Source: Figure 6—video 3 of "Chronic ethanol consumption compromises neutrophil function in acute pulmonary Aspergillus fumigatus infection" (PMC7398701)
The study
The authors give male C57BL/6J mice ethanol in their drinking water for 12 weeks (5%, then 10%, then 20% v/v), or plain water as control, and examine neutrophils and the response to lung infection with the fungus Aspergillus fumigatus.

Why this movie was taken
It is one of four intravital movies comparing control and ethanol-treated mice, each given vehicle (saline) or LPS, a bacterial inflammatory stimulus. This one is a control (water-drinking) mouse given LPS; no fungus is involved. The LPS was injected locally 2 h before the cremaster muscle was exposed, spread on a viewing pedestal and superfused with warm PBS. Post-capillary venules were filmed through a 20x objective. Single greyscale panel; the paper does not say what dye or label, if any, makes the bright spots visible. The authors counted leukocytes as rolling if they moved slower than the erythrocytes in the vessel, and as adherent if stationary for at least 30 s. No clock or scale bar; frame interval not stated, and many frames in the file are repeats.

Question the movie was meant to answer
How do leukocytes move along, or stay on, the venule wall in a control mouse after LPS?

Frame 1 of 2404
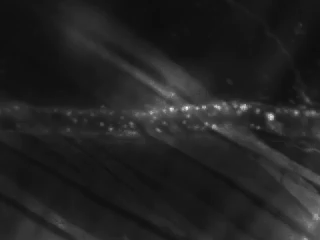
A post-capillary venule crosses the cremaster between obliquely running bands that are probably striated muscle fibres, and its wall is where blood leukocytes leave the circulation. In such venules, known from other work, LPS acts through TLR4 on endothelium and resident macrophages. Within a couple of hours the endothelium displays P- and E-selectin, whose short-lived bonds let flowing leukocytes tether and roll. Chemokines held on the endothelial surface then switch leukocyte β2 integrins to high affinity for ICAM-1, stopping the cells, which may later crawl and emigrate. This water-drinking mouse shows how that cascade runs without ethanol.

The venule already appears to hold many leukocytes, at least two hours after LPS: bright spots, probably leukocytes although the label is unstated, crowd along one wall almost continuously, with fewer along the other and some apparently between. Those apparently in mid-lumen could sit on the near or far wall, because the vessel is seen in projection. The wall-hugging pattern fits an inflamed endothelium capturing cells, but some spots could be perivascular cells or leukocytes that have already emigrated, and the smallest could be platelets. A single frame cannot separate rolling from firm adhesion; the coming frames must show which cells move and which stay.

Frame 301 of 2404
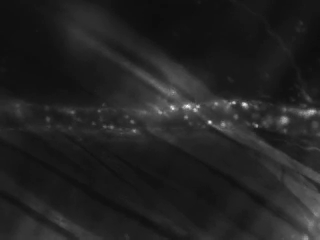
Leukocytes in this venule are mostly exchanging places on the endothelium rather than staying locked to it. Several spots can be followed with reasonable confidence in short steps toward the same end of the vessel, along both walls. The probable cause is rolling: as flow pushes a cell, selectin bonds break behind it and form ahead. Fast-flowing blood cells would not be trackable at this sampling. The nearly continuous row on one wall has become patchier, as expected if cells move at unequal speeds.

One large bright body, perhaps a big leukocyte or a small cluster, advances quickly at first, then creeps, so its bonds may be holding it longer. Some places, such as near the crossing muscle fibres, stay occupied, by either arrested cells or successive rollers. Fainter, blurred cells now appear between the walls downstream, probably out of focus on the near or far wall. Without a time scale, the 30-second adhesion test cannot be applied.

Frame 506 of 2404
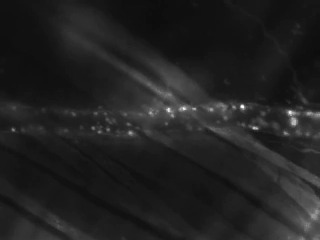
The endothelium now seems to hold two populations: a few leukocytes that stay put while others keep rolling past them. Where the muscle fibres cross the vessel, two bright cells and a smaller one just past them keep their places once the slight shift of the whole tissue is allowed for, as do a bright cell and two fainter ones on or near the opposite wall farther upstream. They are candidates for integrin-mediated arrest on ICAM-1, although cells already outside the endothelium would look the same.

Elsewhere, occupancy hides turnover. Just downstream of the crossing, bright cells advance in uneven steps along the wall, so the one now there is probably not the one seen earlier. The large body barely creeps, then steps forward at the end and looks narrower, as if a strong attachment had yielded to flow; rotation or a focus change could also explain its shape. Upstream, small spots have gathered between the walls, suggesting that capture continues to supply new rollers.

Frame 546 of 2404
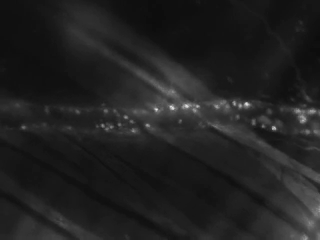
Within one short stretch of venule, neighbouring leukocytes differ in how firmly the endothelium holds them. The cells at the muscle crossing and the bright one on the opposite wall still keep station as the tissue shifts, strengthening the case for arrest. The bright cell just downstream of the crossing now barely moves either, while another closes in behind it, so a rolling stretch can become a stopping place, if only briefly.

Farther along, on the opposite wall, a compact bright pair or short row gives way to spaced-out cells. The leader has probably rolled ahead as its selectin bonds released faster than its neighbours', although refocusing makes identities uncertain. The large body continues the step it has just begun, travelling several times faster relative to the tissue than in its earlier creep before slowing again, so its attachments have loosened rather than tightened. It now looks lobed, which favours a small cluster over one big leukocyte, unless a neighbouring wall cell overlaps it. Upstream, a cell on each wall advances slowly while others nearby hardly move. This spread of speeds under shared flow points to differences in adhesion, though local shear could contribute.

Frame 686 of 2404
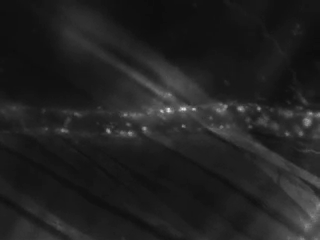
The endothelium is releasing some of the leukocytes it had slowed, while a small core stays bound. Downstream of the muscle crossing, the leader of a bright pair pulls away along the wall while the follower stops behind it. The leader's near-stop therefore now looks like a pause in rolling rather than lasting arrest, probably because its selectin bonds loaded and broke before integrins could secure it. Far upstream, a cell on the opposite wall advances in fairly regular small steps, as expected of slow rolling.

At the crossing, the core cells keep station, allowing for tissue motion, and another creeps up behind them. The opposite wall needs more caution: a bright cell beside the fibre edge disappears and the site is bright again at the end, so occupancy there may be turnover, although its neighbour just upstream stays put. The large body rolls or slides a last stretch, about its own width, and then stops by about frame 650, which may be the switch from rolling to firm adhesion. It then looks compact, so its earlier lobed outline is weak evidence for a cluster.

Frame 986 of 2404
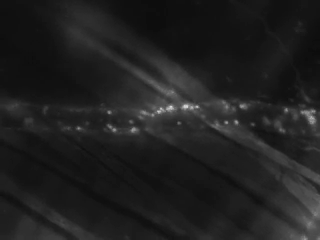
The endothelium now stacks incoming leukocytes behind ones it already holds, while cells elsewhere roll, pause and roll on. At the muscle crossing, the bright core cells move only with the tissue. A cell arriving from upstream advances, then stalls behind them, and others lengthen this into a short row. Local chemokine or ICAM-1 may be dense there, bound cells may capture arrivals through L-selectin–PSGL-1 contacts, or flow may be disturbed.

Downstream, a bright cell crosses from beside the fibre edge in nearly equal steps, with another following. Such steady progress fits selectin bonds forming and breaking in balance, without integrin arrest. On the opposite wall, the upstream fibre-edge site empties, supporting turnover there, while its neighbour holds. Farther upstream on that wall, the steady roller stops for roughly 120 frames and then moves on. Just past the crossing, the follower that had stopped behind the earlier leader also leaves, after about 270 frames in place. Holding for a while therefore does not commit a cell to arrest.

The large body now hardly moves relative to the tissue, so its attachment holds. A rolling pair closes on it and merges with its outline, by contact or overlap in projection.

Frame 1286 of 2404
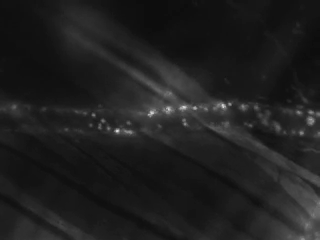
The endothelium keeps its firmly held leukocytes while the queue behind them turns over. At the crossing, the core cells move only with the tissue, but the short row behind them breaks up. One row cell that had pressed against the first core cell for hundreds of frames lets go abruptly, skirts the core on its lumen side within about 15 frames, and slows again beside the last core cell before rolling on. Flow probably carried it once its bonds failed, until new bonds caught it. A new bright cell or small cluster ends up at its end of the row. Most row cells were therefore probably rolling slowly or paused, held by selectins or briefly engaged integrins, rather than durably arrested.

Between the walls, a follower catches the brighter leukocyte ahead until the two appear to touch as they pass below the crossing. The leader's uneven steps suggest its bonds hold it more variably than the follower's.

On the opposite wall, the steady bright roller advances toward a short, persistent row at the fibre edge. Downstream, the large body stays in place relative to the tissue. Because it travelled along the vessel earlier, firm attachment inside the lumen is likelier than a position outside it.

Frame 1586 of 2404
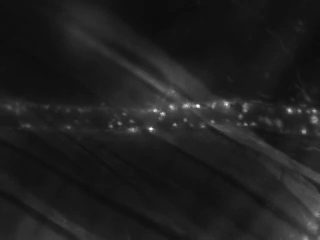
Leukocytes keep passing through a venule in which only a few sites hold cells firmly. At the muscle crossing, three core cells, the last one smaller, still move only with the tissue, supporting integrin-mediated arrest. The bright cell or cluster behind them is no more permanent than the earlier queue: it edges toward the core, slips off along the lumen side of the first core cell, and a bright cell or pair then lodges beside the last one. The speed and path match the cell that skirted the core before, so this is probably the same body rolling around held cells. New arrivals move up behind the core, so capture continues upstream.

On the opposite wall, the steady bright roller reaches the fibre-edge row, slows to roughly half its previous pace without fully stopping, and emerges beyond it, leaving the row dimmer. A cell held at that row stays behind. The wall there delays rollers without necessarily keeping them, perhaps because bonds last longer or flow is weaker beside the held cell. More small, distinct cells now lie between the walls, suggesting more rollers on the near or far endothelium, although a focus shift could contribute. The large downstream body remains fixed.

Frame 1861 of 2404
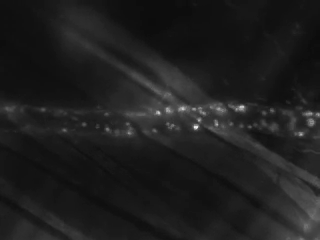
The endothelium lets leukocytes it has delayed re-enter steady rolling, while its firmly held core keeps its members and gains a candidate. On the opposite wall, the bright cell beyond the fibre-edge row advances in modest, somewhat uneven steps past the level of the crossing, at about twice the pace it had beside the row. That fits selectin bonds turning over without lasting integrin arrest, although in other work β2 integrins also help slow rolling cells [PMC8417109]. Smaller cells occupy the row's site and reach farther upstream, so arrivals probably still slow there.

At the crossing, all three core cells move with the tissue; passing cells briefly hide the smallest, and the bright cell lodged beside it rolls away. Just behind the core, a bright cluster holds and separates into two cells. One slips on toward the core, where its route becomes uncertain. The other creeps a last step and by about frame 1820 stops just short of the core, perhaps newly arrested.

Past the core, small cells crowd the wall in a changing row, consistent with continued rolling traffic, though sharper focus may reveal more of them. The large downstream body still moves only with the tissue.

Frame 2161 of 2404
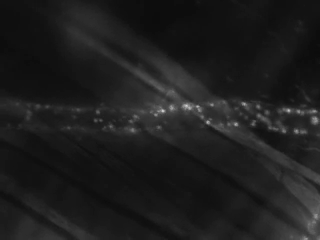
Rolling leukocytes now spread along the downstream endothelium, while the firm core stays bound. The crowd just past the muscle crossing thins. Farther along, both walls carry rows of distinct cells, with a slanting string between them that probably lies on the near or far wall. On the opposite wall the earlier bright pair leaves, then another bright cell advances in small steps with followers filling in behind. Successive rollers, not accumulating arrested cells, are the likeliest cause, although sharpening of previously blurred cells exaggerates the increase.

At the crossing, the three core cells still move only with the tissue, and so does the cell that stopped behind them in the last interval, so it now looks like a fourth firmly held cell. Arrivals pack in behind it, then one appears below the core and the cluster loosens, as if selectin-bound cells can roll around integrin-held ones; its identity is not certain. Beside the opposite fibre edge, the bright roller that came through the upstream row keeps going. It loses about a third of its pace but still covers several cell diameters relative to the tissue, so its bonds slow it without stopping it. The large downstream body still does not move relative to the tissue.

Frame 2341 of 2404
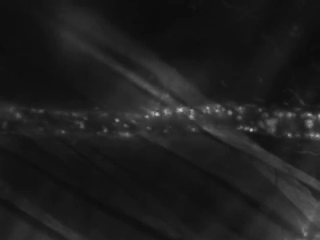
The endothelium, or cells already bound to it, now holds a bulky group of leukocytes in the downstream venule. The slanting string between the walls draws into a broad, patchy mass. Its brighter part stays near its starting place, then moves downstream relative to the fixed large body at about the pace of single rollers, and slows near the end. It overlies blurred bodies that have kept station here through much of the movie, so some of its bulk is overlap with cells held on the near or far wall. A similar mass lay here around frames 750–830 and thinned, so gathering at this stretch recurs. Slowed rollers may be catching one another through L-selectin–PSGL-1 contacts, although in other work flowing wild-type neutrophils did not form lasting aggregates [PMC5437312]. Platelets could help bridge them, but nothing here identifies them. The movement argues against lasting arrest of the whole group.

Rolling continues around it. A probable single cell leaves the crossing and advances in fairly even steps. On the opposite wall, the bright cell followed from far upstream advances, nearly stalls, then creeps on with a short row close behind. At the crossing, the three core cells and the one stopped behind them still move only with the tissue.

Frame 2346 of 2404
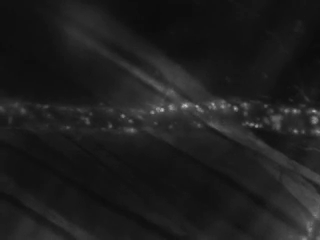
The venule and its bound leukocytes shift together over this short interval, and adhesion along the endothelium hardly changes. The muscle fibres, the large downstream body, the bulky group and nearly all wall cells move by about the same amount. Similar jerks recur through the movie, about every 18 frames, so breathing is a likelier cause than a chance muscle twitch. This shared step is not rolling. The bulky group keeps its outline and its spacing from the large body, so it is holding for now, but so do cells seen rolling earlier. An interval this brief cannot separate arrest from slow rolling.

One local change exceeds the tissue shift. At the downstream end of the muscle crossing, a rolling cell that had drawn level with the smallest core cell slips about one cell diameter ahead along its lumen side, leaving the two oblique. The core cell stays put, so this is a roller passing a held neighbour rather than rotation of a bilobed cluster. The bright core cell just upstream moves only with the tissue, consistent with firm adhesion.

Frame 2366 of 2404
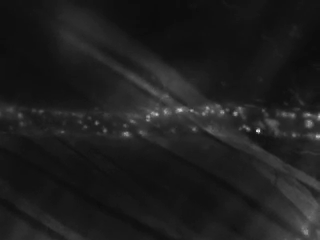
The endothelium lets a leukocyte leave its row on the downstream opposite wall. The row's bright leader advances in fairly even steps relative to the fixed large body, and its followers advance less, so a gap opens. This looks like rolling, with the leader's selectin bonds turning over faster than its neighbours'. Because the tissue drifts the other way, the leader's true progress is greater than it appears. Its sharp brightening is probably refocusing or overlap with a fainter cell, not activation.

The bulky group now yields unevenly: its upper part stays almost fixed relative to the tissue, but its lower part swings downstream. Flow may be shearing it around its better-held cells, although relative movement of cells overlapping in depth would look similar. The apparent hold in the last interval was therefore temporary for at least part of the group.

At the muscle crossing, the brightest cells still move only with the tissue, supporting firm adhesion there while rolling continues nearby.

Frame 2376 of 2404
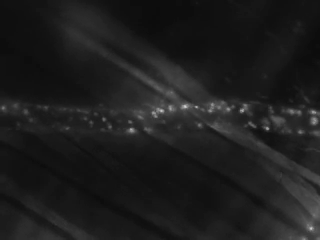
The endothelium holds most of its leukocytes while letting the leader on the downstream opposite wall keep rolling. Muscle, venule and bound cells first jerk together toward the downstream end, then nearly stop, so about half of the leader's apparent advance is tissue motion. Measured against the fixed large body, the leader still gains roughly a cell diameter, mostly after that jerk, while its followers barely advance. Its selectin bonds are probably turning over faster than theirs. The leader also dims as it rolls, supporting the earlier view that its brightening was optical rather than activation.

The bulky group's upper part keeps its upstream edge almost fixed but bulges downstream. Its lower tail stretches farther along the wall and then breaks into faint, separate pieces. Flow is probably pulling its less firmly bound cells away from better-held ones, although fading through defocus could add to the effect. Just past the muscle crossing, one wall cell gains slightly on the tissue, consistent with slow rolling, while the core cells keep station, again consistent with firm adhesion.

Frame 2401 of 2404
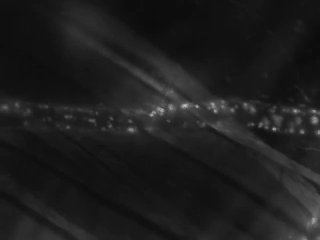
The endothelium is slowing the opposite-wall leader without arresting it, while the bulky group probably splits. Measured against the fixed large body, the leader first gains ground quickly, then only creeps, while probable followers advance and crowd behind it. Its bonds may be holding longer, through selectins or brief β2-integrin engagement, although locally lower shear would have the same effect. The gap that opened earlier was therefore temporary.

The group bulges downstream, then narrows by about a fifth just as a blurred body appears ahead of it, which afterwards barely moves. The simplest reading is that flow tore off the less firmly held side and the wall caught it again, though refocusing at that tissue jerk could contribute. The remainder stays nearly fixed. Just past the muscle crossing, stacked cells advance and become oblique as the lower one pulls ahead, probably through unequal bond release.

The three core cells at the crossing and the one behind them keep station. The movie thus ends with continued rolling, variable pauses and a small, probably adherent population. Without a clock the 30-second criterion remains untested. If the jerk every 18 frames or so is breathing, at 133–213 breaths per minute as in anaesthetised mice [PMC4406741], the whole movie would last very roughly 40–60 s, enough for the core cells to qualify.

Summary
After LPS, this control mouse's post-capillary venule catches leukocytes, slows them and releases most of them. In other work, endothelial P- and E-selectin support rolling, β2 integrins slow it further [PMC8417109], and chemokine-activated β2 integrins binding ICAM-1 support arrest; none is labelled here. The endothelium already carried many probable leukocytes at frame 1. Cells then advanced along both walls in uneven steps, paused and moved on. One bright cell on the wall opposite the crossing can be followed from about frame 420 to 2401, along most of the visible venule. Three cells at the muscle crossing moved only with the tissue throughout, and a fourth stopped behind them by about frame 1820. Others queued there and dispersed; at least one skirted the held cells and slowed again beyond them (frames 1011–1066). A few further spots, mainly on the opposite wall, also never moved. A large bright body travelled downstream until about frame 650, then stayed nearly fixed. From frame 2161 a string of cells became a bulky group that moved, stopped and probably split by frame 2386. No leukocyte could be followed out of the vessel.

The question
The movie answers the question partly. In this control mouse after LPS, most trackable leukocytes roll at variable speeds with pauses, while a few stay. Rolling shows best in the long-followed cell, whose pace halves beside the opposite wall's fibre-edge row (1286–1401) and then roughly doubles (1586–1861). Staying shows best in the three crossing cells (1–2401), the fourth (1820–2401) and the large body (650–2401). Without a clock or visible erythrocytes, neither counting criterion can be applied. The tissue jerks about every 18 frames; if that is breathing, the movie may last very roughly 40–60 s and the core cells would pass 30 s, but heartbeat or sampling could mislead this guess. Leukocyte identity is assumed, and held cells could lie just outside the endothelium. In the companion saline control, moving cells are sparser and cover more ground per frame, as expected if LPS increases and slows rolling; in the ethanol-plus-LPS movie the pace per frame is similar to here. With one venule each and unknown frame rates, neither comparison is firm.

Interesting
1. The large body advances, creeps, advances again, then stays fixed (frames 1–650 onward). This could be a rolling-to-arrest transition, and its earlier travel makes an extravascular position unlikely. I am confident of the movement, less so of what the body is. Timed imaging with Ly6G and CD41 labels, with and without β2-integrin blockade, would test whether it is a neutrophil, a cluster or platelet-bound.

2. Cells repeatedly stall at the same places: behind the crossing core, beside the opposite fibre edge, and just past the crossing, where two cells in turn stopped for about 270 frames and left (about 560–835 and 960–1225). Local ICAM-1 or chemokine, bound leukocytes, or fibre-altered flow could explain this. I am fairly sure of the repeated stalling, but not of its cause. ICAM-1 and chemokine staining, combined with flow mapping using tracer beads, would separate these.

3. A slanting string becomes a bulky group that moves at roller pace, stops and probably splits (frames 2161–2401). Leukocytes may be capturing one another through L-selectin–PSGL-1, but blurred bodies that keep station there contribute by overlap, and flowing wild-type neutrophils did not form lasting aggregates in other work [PMC5437312]. Confidence in clustering is low. Fast confocal imaging, then L-selectin or PSGL-1 blockade with rolling flux matched, would test it.

